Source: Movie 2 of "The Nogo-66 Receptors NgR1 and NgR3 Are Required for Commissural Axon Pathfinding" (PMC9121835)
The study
The authors ask whether Nogo receptors play a part in how dI1 commissural axons navigate at the floorplate, the ventral midline of the spinal cord. They use live imaging of intact spinal cords ex vivo and gene knockdown in chicken embryos.

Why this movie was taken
It is a close-up from the live imaging of spinal cords cultured with NEP1-40 (2 µM), a peptide that blocks the interaction of Nogo with its receptor NgR1. Embryos were electroporated on one side at E3 with Math1::tdTomato-F, which labels dI1 neurons and their axons; cords were dissected at HH22. Labelled axons appear dark on a light background. The dashed line marks the floorplate exit site; r is rostral (up), c is caudal (down). Symbols were added by the authors to point out individual axons. Z-stacks of 30-45 planes, 1.5 µm apart, were taken every 15 min for 24 h; the printed clock is in hours. Scale bar 20 µm. No control condition is identified in this movie.

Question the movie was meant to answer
How do individual dI1 axons behave at and beyond the floorplate exit site when NEP1-40 is present?

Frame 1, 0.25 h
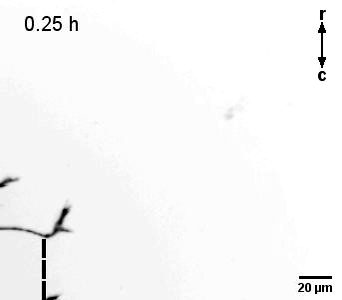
The dI1 neurons sit in the dorsal spinal cord and send commissural axons ventrally, across the floorplate and into the contralateral side. From other work, the floorplate first attracts these axons; while crossing, their growth cones change the receptors they display, so that they are then expelled and read rostrocaudal cues, including Wnt and Shh gradients. Normally they turn rostrally at the exit site and extend along the floorplate border. Here NEP1-40 blocks Nogo binding to NgR1, testing whether that interaction helps growth cones leave the floorplate and choose their direction. Membrane-targeted tdTomato in one side's dI1 neurons lets single crossing axons be followed.

At 0.25 h the system is at the decision point. One axon has crossed, and its growth cone lies just past the exit site, its thick main part angled rostrally but also away from the floorplate, while a thinner process points straight outward. It is probably still sampling both directions, so this is not yet a completed turn. A second axon, more rostral, has its tip still within the floorplate, and a third is just emerging farther caudally. No clearly traceable axon occupies the territory beyond, so these are early arrivals with few labelled axons to follow. With no control here, the oblique heading cannot yet be attributed to the peptide.

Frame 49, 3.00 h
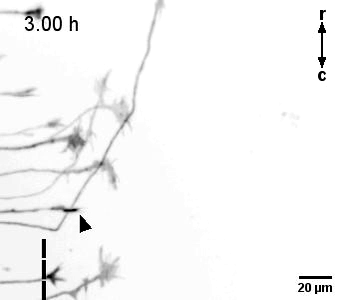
The growth cones are leaving the floorplate but resolving their direction very differently. The first axon withdrew its outward process by 0.5 h and committed rostrally, though obliquely. It sent out a second caudal-outward branch near 1 h and lost it by 1.5 h, then steered more strictly rostrally some 50 µm beyond the exit site, covering roughly 70 µm/h before leaving the field. It can therefore still choose the rostral side with NEP1-40 present.

Later arrivals are slower and less uniform. Two growth cones met, then separated: one turned rostrally, while the other went straight out, crossed the first axon's shaft and now bends caudally. A third, after heading rostrally, is arching back outward. The caudalmost growth cone, spread and bearing filopodia, creeps outward at only about 12 µm/h. The arrowhead axon, its growth cone slim, runs past the exit site without turning.

These growth cones probably have an intact motor but weakly read turning or border cues; without a control, the peptide's contribution remains unproven.

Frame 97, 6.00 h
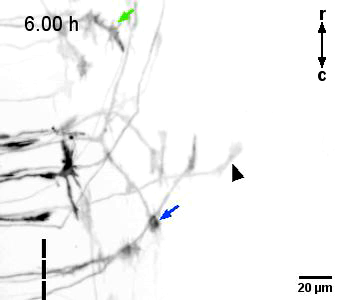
Axon choices are diverging further: the floorplate releases the growth cones, but they don't settle on one path or direction. The arrowhead axon keeps heading outward, ending about 120 µm beyond the exit site with only a slight rostral drift. It slowed and spread near neighbouring growth cones around 4-4.5 h, then resumed at about 30 µm/h.

The blue-arrowed axon crept caudally and outward, then its growth cone compacted and paused on meeting the caudalmost axon. The caudalmost axon kept advancing, curved past this contact and turned rostrally about 90 µm out, with another growth cone following its shaft. The arching axon now extends a rostral process too, while the spread growth cone near the exit site turned rostrally beside an earlier axon.

Farther rostrally, the green-arrowed growth cone bends caudally, and a new arrival splays both ways at the exit site. Rostral cues therefore remain readable, but probably compete poorly with local contacts; the peptide's role still needs a control.

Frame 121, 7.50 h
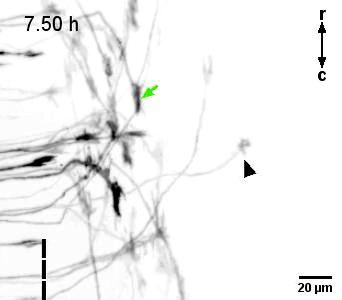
The axons beyond the exit site are now committing in opposite directions, with much of the new growth caudal. The blue-arrowed growth cone paused at its contact with the caudalmost axon only briefly: it elongated, crossed, and ran caudally out of the field at roughly 35-40 µm/h. The arching axon apparently lost its rostral process, and its growth cone descended to that same crossing. The green-arrowed growth cone crept for an hour, then accelerated caudally to about 50 µm/h, against the rostral course of a neighbouring axon. Yet the caudalmost axon kept extending rostrally (about 30 µm/h), while the arrowhead growth cone shrank and stalled.

At the exit site, the splayed growth cone met another emerging from just caudal. They spread filopodia over each other for about half an hour, then parted: one bent caudally, the other apparently continued rostrally and outward along an older shaft.

Growth cones sharing this territory therefore choose opposite headings, so polarity information is probably read weakly, with axon contacts affecting pauses and paths. Whether blocked NgR1 causes this remains untested here.

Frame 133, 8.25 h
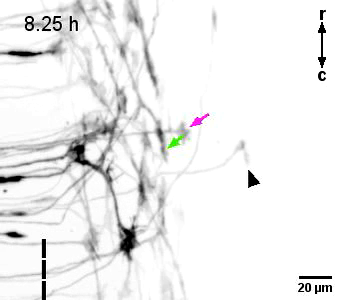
The caudal bias beyond the exit site is strengthening, and contacts mostly slow growth cones without deciding their direction. The green-arrowed growth cone met the magenta-arrowed one at about 8.0 h, then slipped past caudally (about 40 µm/h), while the latter kept going straight outward. Another growth cone entered from rostral and is also running caudally. The arrowhead axon's stall now looks like a pause before turning: its compact tip has reshaped into a thin caudal hook. The caudalmost axon, in contrast, still extends rostrally at about 40 µm/h.

The bright growth cone that had bent caudally slowed as it reached the crossing axons and spread filopodia there, probably testing their surfaces. A follower touched its shaft at the exit site, then became compact with a rostral lobe, so its choice remains open. More growth cones are arriving through the floorplate, so crossing and exit continue. Weak reading of polarity cues under NEP1-40 fits this mixture, but only a control could show it.

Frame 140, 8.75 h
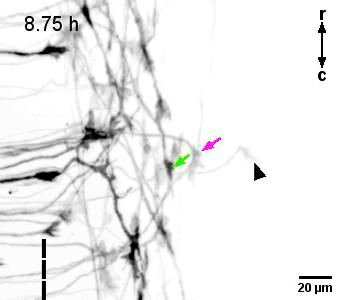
The caudal bias is spreading, but growth cones still choose independently. The magenta-arrowed growth cone spread along the rostrocaudal axis beside the caudalmost axon's shaft, then bent caudally against that axon's course, while the caudalmost axon itself kept growing rostrally out of the field. Contact may therefore trigger a decision without imposing its direction. The green-arrowed growth cone slowed to about 25 µm/h; another growth cone is descending behind it at about 35 µm/h, possibly along its shaft.

The bright growth cone stayed spread at the crossing until 8.5 h, then elongated caudally, although a second labelled process at the field edge obscures its tip. Its follower has now moved rostrally among older axons. The arrowhead tip swung outward again, so its caudal hook was not a completed turn.

New growth cones are reaching the exit site and several splay there, so exit continues. Unstable polarity reading under NEP1-40 remains probable but uncontrolled.

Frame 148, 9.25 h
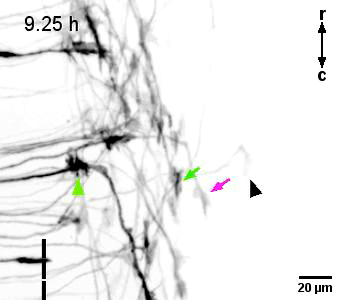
The growth cones are moving readily through the floorplate, then slowing to sample at the exit site. In untreated intact cords, dI1 growth cones also enlarge there and point filopodia caudally before turning rostrally [PMC8248161], so what looks unusual here is the heading chosen afterwards. The newly marked growth cone (green arrowhead) advanced at about 50 µm/h, then roughly halved its speed and sprouted filopodia at the caudally turned bright axon, probably probing its membrane. Just rostral, the splayed growth cone pushed a wedge caudally by 9.0 h, withdrew most of it and now stretches outward among older axons: a tested route, not a turn.

Beyond the exit site, the caudal bias persists. The magenta-arrowed growth cone has consolidated its caudal turn; the green-arrowed one elongates but creeps at about 20 µm/h. Another, farther caudal, ran at about 75 µm/h. A growth cone descending from rostral now overlaps a newcomer leaving the floorplate, outcome open. The black-arrowhead tip hooks caudally again, supporting unstable polarity reading, though the peptide's role remains uncontrolled.

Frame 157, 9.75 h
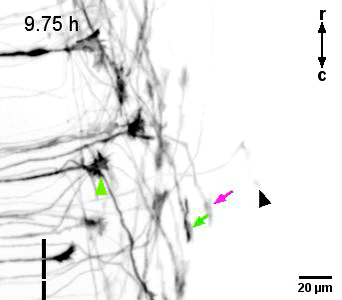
The caudally growing axons are pushing on, while new arrivals still sample at the exit site. The green-arrowed growth cone sped up to about 80 µm/h, then slowed to roughly 35, passing the creeping magenta-arrowed one. The black-arrowhead tip extended its caudal hook, so that turn is now holding. The growth cone descending from rostral slid past the newcomer at about 45-50 µm/h without deflecting, whereas the newcomer remained fanned out with rostral and caudal edges.

The green-arrowhead growth cone spread filopodia in all directions by 9.5 h, then advanced its main lobe outward and rostrally, at about 25-30 µm/h overall. The bright axon's curved shaft straightened beside it, probably under tension. Just rostral, the splayed growth cone moved outward, but again carries rostral and outward projections.

Farther caudal, a slim growth cone crossed the exit site, then flared and tilted its leading edge rostrally within half an hour. This is a lean, not yet a turn, so it does not show which pole it will choose.

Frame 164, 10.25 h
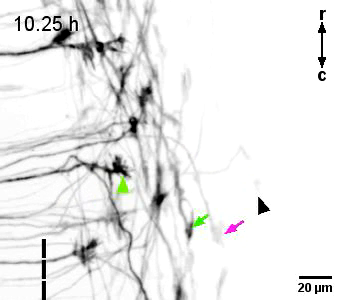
The growth cones keep sampling while moving outward, and tentative turns are being kept or abandoned. The splayed growth cone just rostral of the green-arrowhead axon has now resolved its choice, running rostrally among older axons at about 40 µm/h. The slim growth cone farther caudal did not follow its rostral lean: it went on outward and fanned out filopodia, leaving only a rostral lobe. The green-arrowhead growth cone also continues straight outward at about 25 µm/h, and the neighbouring bright shaft has kinked, so any tension there has probably relaxed.

Farther rostral, a new growth cone followed an earlier axon through the floorplate, then veered rostrally off its shaft. Sharing a track therefore need not impose direction.

Among caudally directed axons, the green-arrowed growth cone has stalled. The magenta-arrowed one surged just over 20 µm by 10.0 h, ending about 10 µm beyond it, then partly withdrew and broadened, while another descended at about 50 µm/h. Polarity decisions appear reversible, but NEP1-40's contribution still needs a control.

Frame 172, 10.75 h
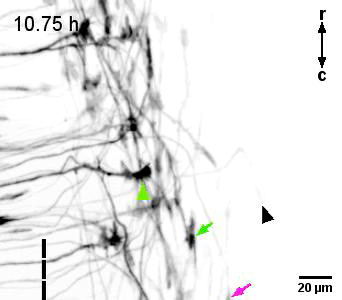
The growth cones are turning both ways from the same territory, and pauses often give way to fast runs. The magenta-arrowed growth cone's partial withdrawal proved temporary: it ran caudally at about 70 µm/h to the field edge, while the green-arrowed one remains stalled, with only a fine caudal process.

The formerly splayed growth cone slimmed and accelerated rostrally to about 50-60 µm/h. Farther rostral, another consolidated a caudal turn at a similar speed, then slowed and forked. A pale growth cone shot outward and caudally by roughly 30 µm, then nearly stopped beside the black-arrowhead axon's shaft, perhaps probing it.

The green-arrowhead growth cone, apparently touched by a caudal process from its rostral neighbour at 10.5 h, continued outward at about 25 µm/h and is now a dense wedge among older axons. The slim growth cone has reached the bright axon's shaft. More growth cones are crossing the floorplate, so weak polarity reading still fits better than failed motility; NEP1-40's role remains uncontrolled.

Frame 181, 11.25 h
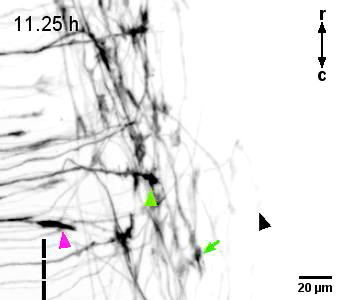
The axons are switching between fast runs and slow probing, even among close neighbours. The magenta-arrowhead growth cone, newly marked, shot across the exit site as a compact, slim spindle: about 45 µm/h, then nearly 100 µm/h, so motility is clearly intact. The green-arrowhead one slowed to roughly 15 µm/h among older axons and its tip now bends caudally, while small side processes sprout from its shaft. A neighbour descended caudally toward it.

The previously slim growth cone has spread along the bright axon's shaft, with a thick process rostrally and another edge caudally, probably testing that membrane in both directions. Farther rostral, a growth cone, probably the one that had veered rostrally, now runs caudally at up to 70 µm/h, so that early heading was not a commitment.

The pale growth cone's pause was brief; it apparently ran about 28 µm caudally. The green-arrowed one resumed slow caudal growth, at about 20 µm/h. Unstable polarity reading still fits, but remains uncontrolled for NEP1-40.

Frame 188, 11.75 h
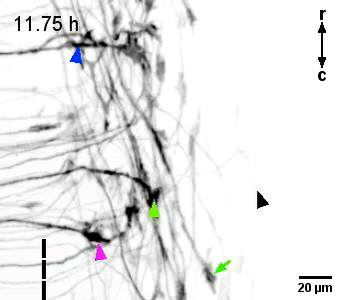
The growth cones are making opposite choices within about 15 µm of each other, so whatever sets direction here is not uniform among neighbours. The green-arrowhead growth cone stood still until 11.5 h, spreading filopodia rostrally as well, then ran caudally at roughly 55 µm/h, and its shaft now curves behind it. Beside it, the slim axon's growth cone gave up its caudal edge and moved rostrally (about 30 µm/h). The magenta-arrowhead growth cone broadened and slowed from about 55 to 35 µm/h as it came up to that slim axon's shaft, probably beginning to sample it.

Farther rostral, the growth cone reported running caudally apparently pulled back its tip and now spreads outward, so that heading too was provisional. A newly marked one (blue arrowhead) is elongating at the exit site among crowded older axons. The green-arrowed growth cone gained about 14 µm caudally, mostly before 11.5 h, while the faint black-arrowhead tip appears to retract. Reversible polarity choices persist; NEP1-40's contribution remains uncontrolled.

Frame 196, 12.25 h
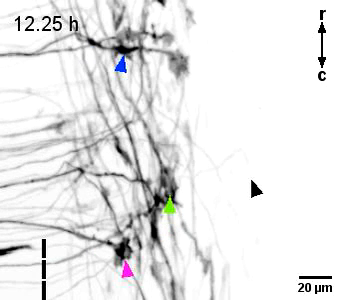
The growth cones are again reversing provisional headings where their paths converge. The green-arrowhead growth cone did not hold its caudal course: its tip shifted about 9 µm outward by 12.0 h, then stopped advancing caudally. The slim axon's growth cone spread filopodia as it reached this tip, and another descended onto both from rostral, so their membranes now overlap and contact is probably prompting renewed sampling. A dense caudal process emerges from this cluster, either a passing growth cone or a branch.

The magenta-arrowhead growth cone advanced as a compact wedge, then opened into lobes and filopodia on meeting the slim axon's shaft, as expected of a switch from travel to probing. The blue-arrowhead one did the opposite, condensing and accelerating from about 40 to 65 µm/h straight outward, apparently along older shafts.

The green-arrowed axon left the field caudally, while the black-arrowhead tip keeps retracting. Another growth cone is crossing the floorplate at about 55 µm/h. Motility remains intact and directional choice labile; NEP1-40's role is still uncontrolled.

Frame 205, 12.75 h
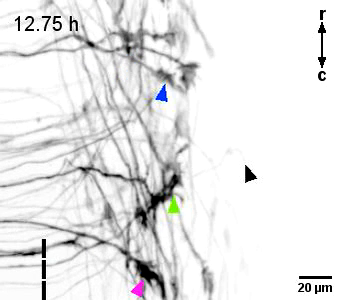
The magenta-arrowhead growth cone has ended its probing at the slim axon's shaft. It put out a caudal process by 12.5 h (about 40 µm/h), then its whole body followed obliquely caudal and outward, its tip covering over 20 µm in 15 min. Contact therefore delayed this axon without stopping it.

The blue-arrowhead growth cone sprouted a caudal-outward process, left the older shafts and followed that heading at about 55 µm/h. It now lies almost against a slow, fanned growth cone ahead. Its straight course was provisional, and track-following again did not fix direction.

In the green-arrowhead cluster, the dense membrane has shifted rostrally and outward, leaving a fine caudal hook, though overlap hides which axon leads. The dense caudal process was probably a passing growth cone: it slid about 16 µm caudally. Another descending one has apparently passed through too.

A newcomer raced through the floorplate at about 80 µm/h, then halved its speed past the exit site. The black-arrowhead axon keeps retracting. Caudal choices remain frequent, but NEP1-40's role is uncontrolled.

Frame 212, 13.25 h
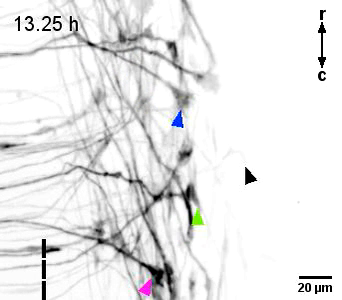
The crowded cluster has resolved into separate choices, so membrane overlap delayed these growth cones without imposing a shared heading. The slim axon's growth cone continued rostrally (about 30 µm/h), leaving a thin shaft. The green-arrowhead growth cone swung outward by 13.0 h. A thin process now runs caudally from it at about 70 µm/h, but another axon descending across it could account for this as well as a branch of its own, so a caudal choice is not established. The dense rostral membrane seen at 12.75 h probably belonged mainly to the slim axon. The third, passing growth cone ran caudally at roughly 100 µm/h along older shafts to the magenta-arrowhead growth cone.

That one has stopped: its caudal process pulled back by 13.0 h and its body stayed put, so its renewed advance was brief. Contact with the passing growth cone may contribute.

The blue-arrowhead growth cone slowed to about 35 µm/h and broadened while still heading caudally and outward; its fanned neighbour went outward instead. Just rostral, another bent caudally. A compact spindle is leaving the floorplate, so exit continues. Neighbours still choose oppositely, fitting weak polarity reading; NEP1-40's role remains uncontrolled.

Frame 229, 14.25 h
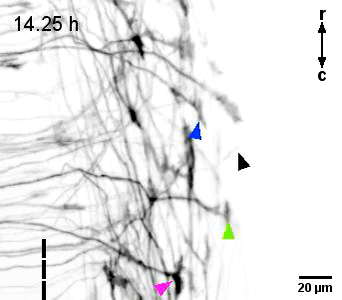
The growth cones beyond the exit site are mostly slowing and stretching along the rostrocaudal axis without committing to a pole. The green-arrowhead growth cone moved outward at about 22 µm/h, parting from the caudal process that had overlapped it, then spread into a T with rostral and caudal arms. The magenta-arrowhead growth cone stayed put until about 13.75 h, then shifted outward and became similarly bipolar. Dense membrane at the slim axon's tip now extends both ways over nearly 40 µm, though a passing growth cone may overlap it.

Others do bend caudally: the blue-arrowhead growth cone crept, then slimmed into a caudal tip, while its outward neighbour accelerated caudally and outward. Two compact growth cones descend from rostral at about 30-45 µm/h, near older shafts.

One newcomer crossed the floorplate at about 35 µm/h and broadened at the exit site. These axons seem to detect the axis but choose its polarity poorly; NEP1-40's role remains uncontrolled.

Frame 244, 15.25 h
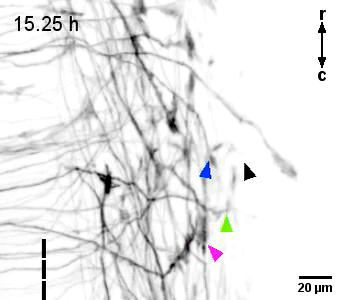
The growth cones are resolving their rostrocaudal hesitation, still in both directions. The magenta-arrowhead axon abandoned its caudal arm and turned sharply rostrally, advancing nearly 25 µm by 14.5 h. It then slowed among crossing shafts, and overlap now obscures its tip. A growth cone near the exit site also ran rostrally, at about 80 µm/h, then slowed to roughly 45 and sprouted filopodia at the green-arrowhead axon's shaft, probably probing it. Rostral growth is therefore still possible under NEP1-40, whether or not these headings last.

The blue-arrowhead growth cone extended its caudal tip at about 25 µm/h. Its neighbour continued obliquely outward and caudally at about 50 µm/h, about 150 µm beyond the exit site, so it has not settled into longitudinal growth. A descending growth cone kept a similar speed.

The dense membrane at the slim axon's tip mostly moved caudally, so much of it probably belonged to a passing growth cone. The green-arrowhead tip has faded, with a possible rostral process overlapping the black-arrowhead axon. NEP1-40's role remains uncontrolled.

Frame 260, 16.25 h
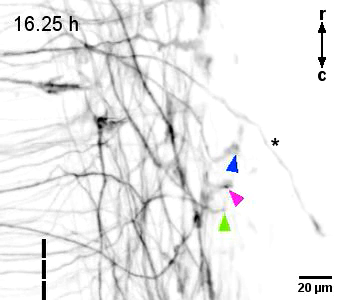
The growth cones are still revising their headings well after turning, so a turn here does not lock in polarity. The blue-arrowhead axon's caudal heading did not last: it crept caudally until 15.5 h, paused, then hooked outward and rostrally by about 15 µm. The magenta-arrowhead growth cone resumed its rostral course in bursts, then swung outward after 16.0 h. The green-arrowhead tip stayed put, its faint rostral process no longer visible.

Near the exit site, the probing growth cone left the green-arrowhead shaft, ran rostrally at up to 60 µm/h, then fanned outward. A descending one curled into a loop around 15.5 h, straightened and apparently exceeded 100 µm/h caudally, with another thickening following it. The oblique outer axon, now marked by an asterisk, steered more caudally, from about 30 to 50-60 µm/h, yet remains oblique. A newcomer crossed the floorplate at about 50 µm/h.

Growth machinery is clearly intact; unstable reading of polarity cues remains probable, but NEP1-40's role is uncontrolled.

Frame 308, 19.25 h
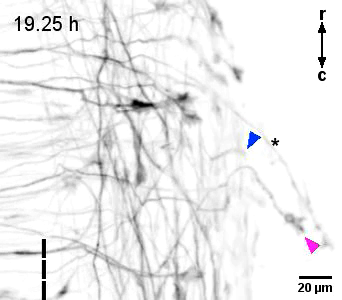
The magenta-arrowhead axon has abandoned its rostral course, so that sharp turn was only provisional. It arched outward, then bent caudally by about 17.0 h at roughly 35 µm/h, paused from 17.75 to 18.5 h, and resumed at about 25 µm/h, now beside the asterisked axon. That axon has stopped making progress, its tip only advancing and withdrawing. The green- and blue-arrowhead tips are also largely static.

Rostral growth persists: the growth cone that had fanned outward near the exit site resumed rostrally and has apparently left the field. A bright newcomer met this axon's path and curled into a ring. It then uncurled, bent caudally by 18.5 h, and ran outward at about 40 µm/h, leaving a stepped shaft that records the hesitation. Farther caudal, another newcomer followed an older axon at about 50-65 µm/h, then fanned straight outward where its guide turns rostrally.

Polarity choices thus remain reversible despite good motility; NEP1-40's role is still uncontrolled.

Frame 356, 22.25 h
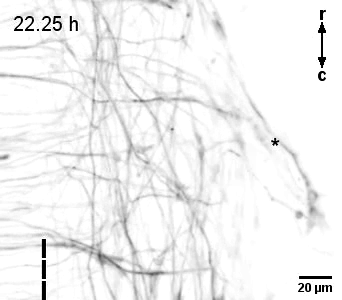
The late axons are still reaching opposite headings, and older shafts serve as tracks more readily than as polarity signals. The magenta-arrowhead axon consolidated its caudal-outward course and reached the field edge by about 20.0 h. Its distal shaft is now hard to trace, so retraction is possible. Another growth cone came down from farther rostral along the outer edge of the labelled axons, joined the asterisked axon's path beside the asterisk at about 21.0 h and followed it caudally. As a compact spindle it rose from about 45 to 60-70 µm/h, then fanned out near that axon's end.

The newcomer that had fanned straight outward turned almost at a right angle caudally by 20.0 h. More growth cones now share its path through the exit site, thickening the bundle. The bright newcomer slowed, then bent obliquely caudally. Meanwhile, a caudally descending growth cone stalled around 20.0 h and apparently made a hairpin turn, running rostrally at about 80 µm/h by 21.25 h.

Rostral growth therefore remains available, but polarity is still unstable after a commitment. Weak cue reading fits these reversals; NEP1-40's role remains uncontrolled.

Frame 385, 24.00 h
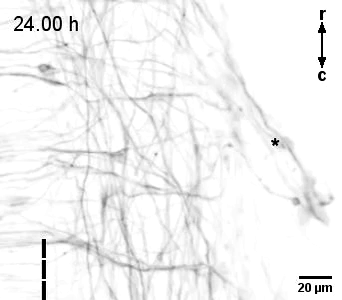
The growth cones are still crossing, running and choosing opposite headings at the end of the culture, so 24 h under NEP1-40 has not exhausted their motility. One traversed the floorplate at about 30 µm/h, ran straight out past the exit site as a slim spindle at about 50 µm/h, then opened into a wedge at older longitudinal shafts. Another, emerging here or entering from caudal, ran rostrally at about 60 µm/h before its tip spread outward. A third travelled outward and slightly rostrally at about 50 µm/h. A follower used the caudal bundle at about 45 µm/h, fanning out where that track turns caudally.

The asterisked axon and its follower made little net progress, only extending and withdrawing processes, while another thickening descended their shaft and apparently slowed. Two newcomers reached the exit site rostrally.

Overall, axons exit readily but turn inconsistently and reversibly. Poorly read polarity cues are the likeliest explanation; without a control, this movie cannot assign that to lost Nogo–NgR1 binding.

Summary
DI1 commissural axons cross the floorplate, and their growth cones must then leave it and read rostrocaudal cues. From other work, Wnt and Shh gradients steer them rostrally along the floorplate border; in untreated intact cord cultures 98% turned rostrally and none overshot [PMC8248161]. Here, with NEP1-40 present, the axons crossed and exited for 24 h, often at 30-80 µm/h, but chose directions inconsistently. The first axon turned obliquely rostrally by 3 h. Later ones went straight outward, caudally or rostrally, and caudal runs outweighed rostral ones between about 6 and 9 h. Growth cones slowed, splayed and probed at the exit site and at older shafts, then often resumed as slim spindles; such slowing and splaying also occur in untreated cords. Neighbours chose opposite headings (11.75 h), several stretched along both directions (14.25 h), and apparent turns were later reversed: the magenta-arrowhead axon went rostrally near 14.5 h, then caudally by about 17 h. Crossing and opposite turning continued at 24 h. Motility seems intact, while polarity cues are probably read weakly.

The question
The movie answers the descriptive question clearly. With NEP1-40 present, individual dI1 axons leave the floorplate but do not share a rostral turn. At 8.75 h, caudally directed growth cones lie beside outward-growing axons. By 14.25 h, the green- and magenta-arrowhead growth cones have run outward and become bipolar, while others descend caudally. At 24 h, the asterisked axon remains oblique, far beyond the exit site.

Cause cannot be read from this movie alone, but the study's companion wide-field movie shows scrambled-peptide and vehicle cords. There most axons turn rostrally into parallel tracts, and growth cones beyond the exit site move mainly rostrally over the 24 h; here rostral and caudal movement nearly cancel. This supports an effect of the peptide over a general fault of the culture. Three limits remain. Controls also splay, and one scrambled-peptide axon bent caudally for a time. The companion NEP1-40 cord, with few axons, still moved mainly rostrally despite misrouted axons, so the defect is partial and varies between cords. Only one cord per condition is shown, and the peptide does not identify which cells need Nogo-NgR1 binding.

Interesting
1. Growth cones follow older shafts but leave them or take opposite headings (10.25, 12.75 h). Adhesion to a track may be separate from polarity reading. I am moderately confident, because projected depth can mimic contact. Sparse two-colour labelling with 3D tracking, or perturbing axonal adhesion molecules, would test it.

2. Some axons extend 120-150 µm outward before settling longitudinally, or never settle (6, 15.25, 24 h). In the companion movie, labelled axons stay within roughly 70 µm of the exit site in both control cords, so these are unlikely to be ordinary lateral trajectories. The NEP1-40 cord there also stayed within that distance, so local tissue geometry could contribute. Confidence in the behaviour is high, in its cause low. Measuring turning distance in many cords, and after NgR1 knockdown in the axons, would separate these.

3. Two growth cones curled into a loop or ring before straightening, one running on caudally (about 15.5 h), the other bending caudally and then going outward (17.75-19.25 h). This could reflect asymmetric traction or conflicting cues. Confidence is low, with only two cases. Faster imaging with actin and microtubule reporters, and curl counts in controls, would help.

